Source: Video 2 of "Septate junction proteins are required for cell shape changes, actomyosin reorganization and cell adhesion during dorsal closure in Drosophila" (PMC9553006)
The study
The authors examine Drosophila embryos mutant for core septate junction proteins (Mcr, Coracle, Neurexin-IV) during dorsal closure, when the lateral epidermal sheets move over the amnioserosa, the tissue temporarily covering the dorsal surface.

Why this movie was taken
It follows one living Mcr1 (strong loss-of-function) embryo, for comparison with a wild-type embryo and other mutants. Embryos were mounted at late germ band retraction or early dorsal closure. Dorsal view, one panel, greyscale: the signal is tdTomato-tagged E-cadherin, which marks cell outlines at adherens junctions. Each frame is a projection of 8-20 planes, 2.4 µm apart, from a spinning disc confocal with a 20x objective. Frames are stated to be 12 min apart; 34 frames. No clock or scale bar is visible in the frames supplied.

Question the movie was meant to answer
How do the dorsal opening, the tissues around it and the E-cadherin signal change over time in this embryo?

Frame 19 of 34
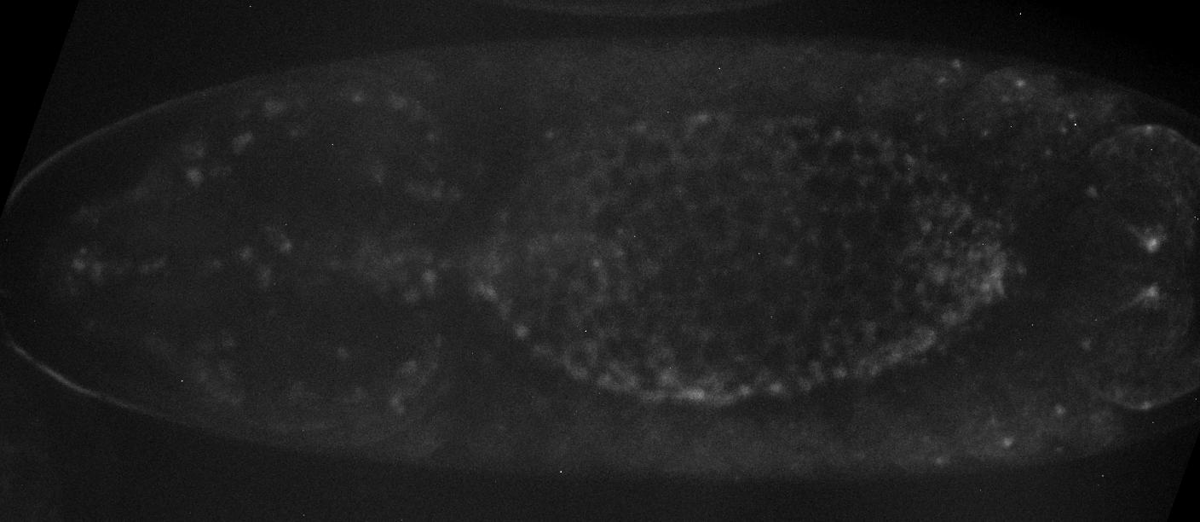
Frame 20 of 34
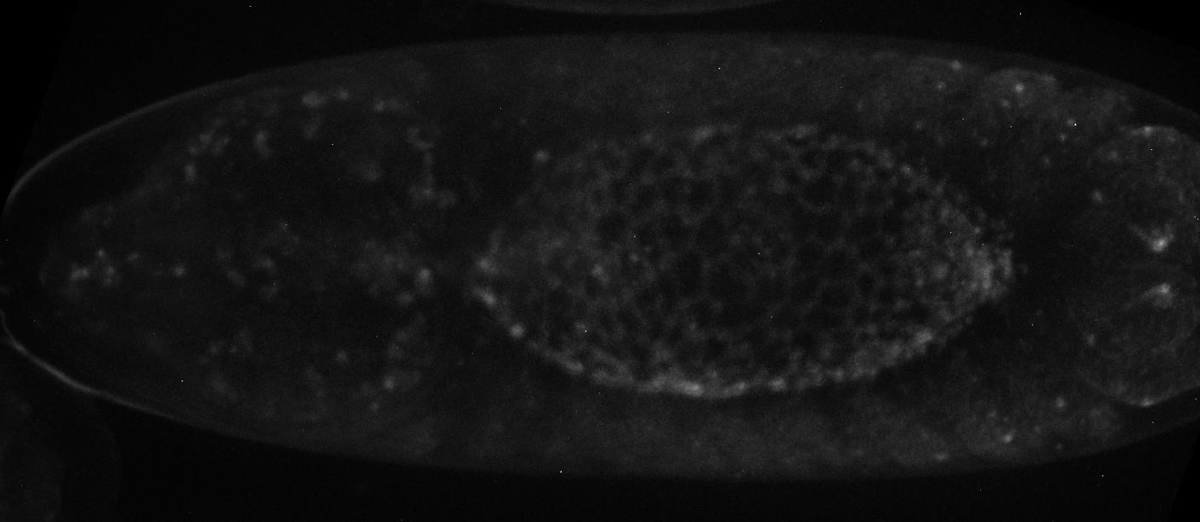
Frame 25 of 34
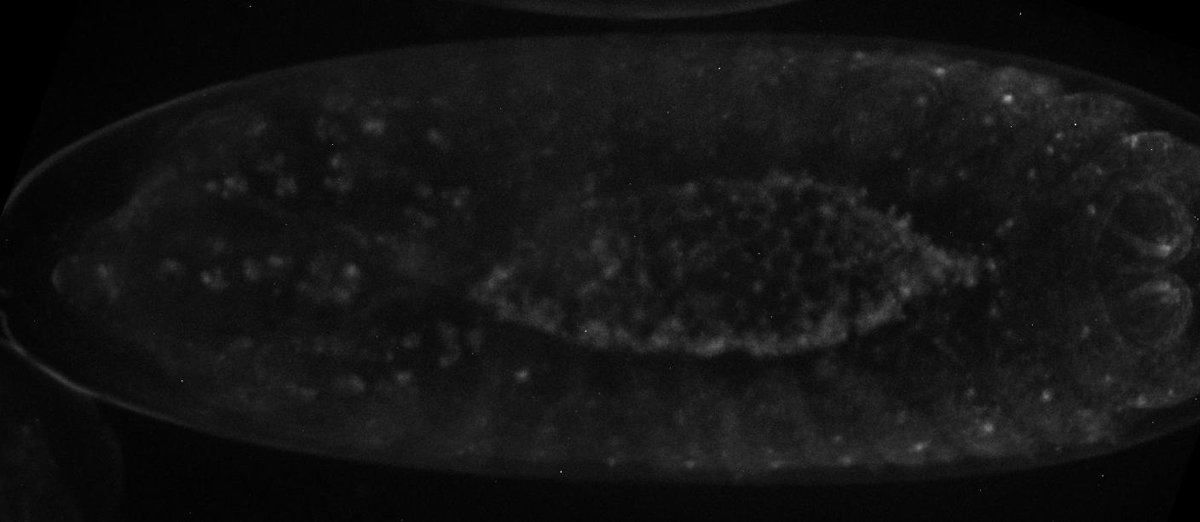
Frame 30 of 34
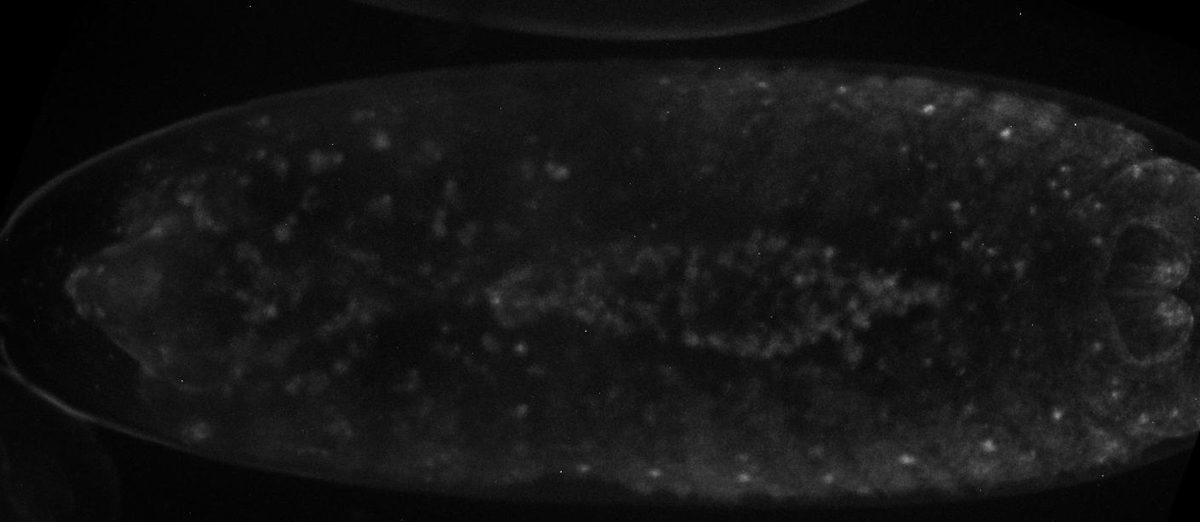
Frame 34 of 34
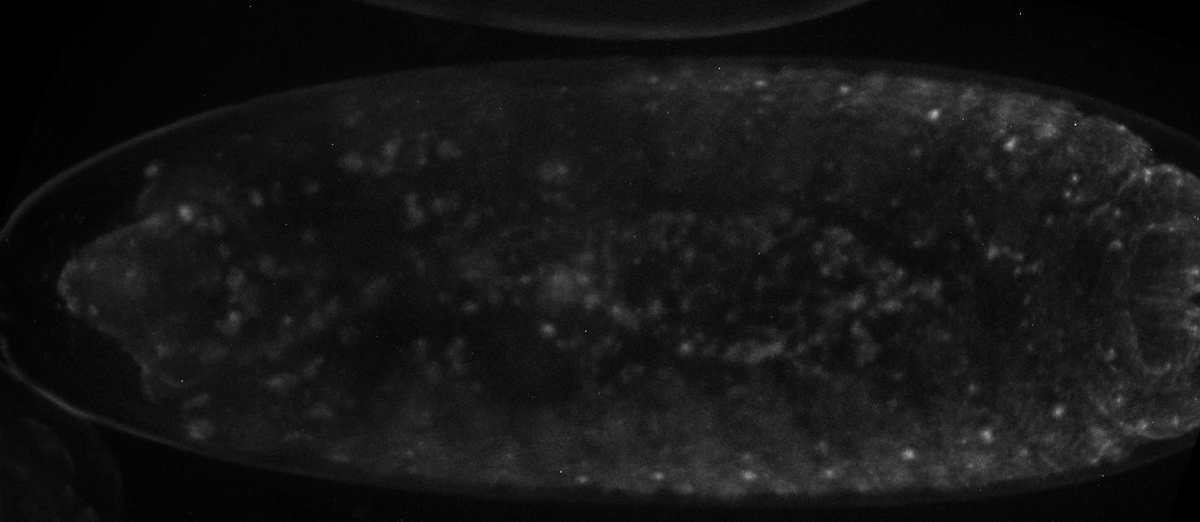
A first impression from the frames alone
Late re-widening of the opening follows a shift of the whole embryo in the field. Seen: the E-cadherin-marked field is narrowest in frame 30 and wider in frame 31. By eye, frame 31 is close to frames 28-29. Between frames 29 and 30 the embryo, including its envelope outline, shifts sideways in the field. Afterwards the mesh breaks into clumps and the field does not narrow again. Inference: either the weakened sheet recoils or bulges, or frame 30 samples a different depth and the real event is a stall from about frame 28 with loss of sheet order. This qualifies the earlier note, which measured the widening from frame 30. Established: wild-type closure normally narrows without sustained reopening.

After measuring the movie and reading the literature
Late dorsal opening briefly re-widens mid-way, then stops
In the one fly embryo lacking the junction protein Mcr that was filmed here, the closing gap on the back narrows steadily until frame 30, then its middle widens for two frames as tissue moves outward on both sides, and it stays open to the end of the movie.

What could not be tested comes first: there are no z-stacks, no leading-edge marker, no tension measurement and no second Mcr1 movie. The claim is about one embryo and one reversal; its cause is inferred.

During dorsal closure two epidermal flanks should approach until the amnioserosa between them disappears. Here they approach, briefly part, then stop. Mid-opening width (x 720-780) is 145, 137, 126 and 118 px in frames 27-30, then 139, 151, 148 and 148 px. In the centre frame 30 lies on the closing trend, so there was no stall from frame 28. The field moved at 29->30, mostly as a stage shift, since a neighbouring embryo's envelope moved about 22 px too; at 30->31 the envelope is still.

Tissue texture agrees. The edges converge 6-18 px per step through frame 30, separate by 17 and 12 px, then hold. Epidermis just outside separates by 14 and 7 px, far-lateral rows by 6 and 1 px. A grid that ignores the drawn edges shows the same at 30->31.

Several measurements pull the other way. Lateral rows came together 6-10 px at 29->30 and gave back about 6, so body relaxation contributes, although net 29->32 the edges gain 15 px and those rows change by -3. The second step is mostly on the upper side. The rear ends narrower than in frame 29, the front keeps narrowing, and area ends below frame 28. Lateral brightness rises from frame 30, so sampled depth may have changed. I therefore narrow the claim to the middle and put a real reversal at 70%.

The authors star a front tear in the panel matching frame 27. An inference, not a test: as E-cadherin fades and the front fails, the sheet no longer balances the pull of the epidermis. Pressure from below would look the same, and the paper's ablations found no tension difference between genotypes.

Of three other movies, wild type closes without sustained reversal; Nrx-IV has outward motion of its lower flank, beside and then behind its tear, without clear reopening of its rear; cora cannot be measured across an imaging change.

The source paper is the nearest work. It reports tears and stalls, and Figure 1B has about 1 of 4 torn Mcr1 traces, and two cora4 traces, turning upward, undiscussed in the passages read; Figure 5A skips the minimum. Brief outward edge motion after induced epidermal contraction is published. What is left as new is a small mid-opening reversal in one embryo: a qualification, not a discovery.

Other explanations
1. Whole-embryo shape change (contraction in frame 30, relaxation or dorsal flattening after), seen in projection. About 20% as main cause. For: lateral rows converge 6-10 px then separate 6; rear width drops faster than trend in frame 30. Against: net 29->32 lateral rows -3, edges +15.

2. Different depth after repositioning, or yolk seen through the sheet. About 7%. For: lateral epidermis brightens from frame 30 (34, 39, 42, 45; the measuring window was also moved); upper edge faint. Against: matched epidermal texture moves outward on both sides at 30->31. Needs the z-stacks to exclude.

3. Frame 30 alone is an outlier. About 3%. Against: centre on trend; frames 31-34 stay above frame 29 in x 660-840.

4. Internal pressure bulging a weak sheet: a real reversal with another motor; not separable here, shares the 70%.

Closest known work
Nearest: PMC9553006 (opened), the source: same embryo, tear and arrest, and re-lengthening traces in Fig. 1B. Left as new: mid-opening width reversal and outward flank motion in this one embryo, seen after the starred front tear.
- PMC9148979 (opened, passages): induced contraction of lateral epidermis moves the leading edge ventrally for 2.5 min. Same direction and force balance; induced, brief, not a junction mutant.
- PMC4718732 (opened, passages): Crumbs mutants progressively lose the amnioserosa and fail closure; differs in gene, and the sheet is already disorganised at germ band retraction.
- PMC3208594 (opened, passages): E-cadherin balances stresses in closure; no late re-widening in the passages read.
- PMC3722180, PMC3140500 (opened, keyword passages): no reopening found there.
- PMC4978892: abstract only. Gorfinkiel and Arias 2007 (leading-edge tears in E-cadherin/Armadillo mutants, cited in the source): not opened, so an earlier description there is not excluded.

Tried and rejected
- Widening explained by the field shift: rejected; shift 29->30, widening 30->32, envelope static at 30->31.
- Frame 30 as sole outlier: rejected for x 660-840.
- Stall from frame 28: rejected.
- Lasting re-widening of the rear: weak; x 840-900 ends at 65 px against 74 in frame 29.
- Hidden acquisition gap at 29/30: no sign; Fig. 5A gives 89 min for about 7 frames (matched by eye).
- Cora4 upper flank moving back in frames 20-25: the lower flank moves the same way and faster, so roll or drift with convergence.
- Whole-field and band registration of early frames gave impossible shifts (up to 200 px) and was not used. Head-block matching at 29->30 also failed.

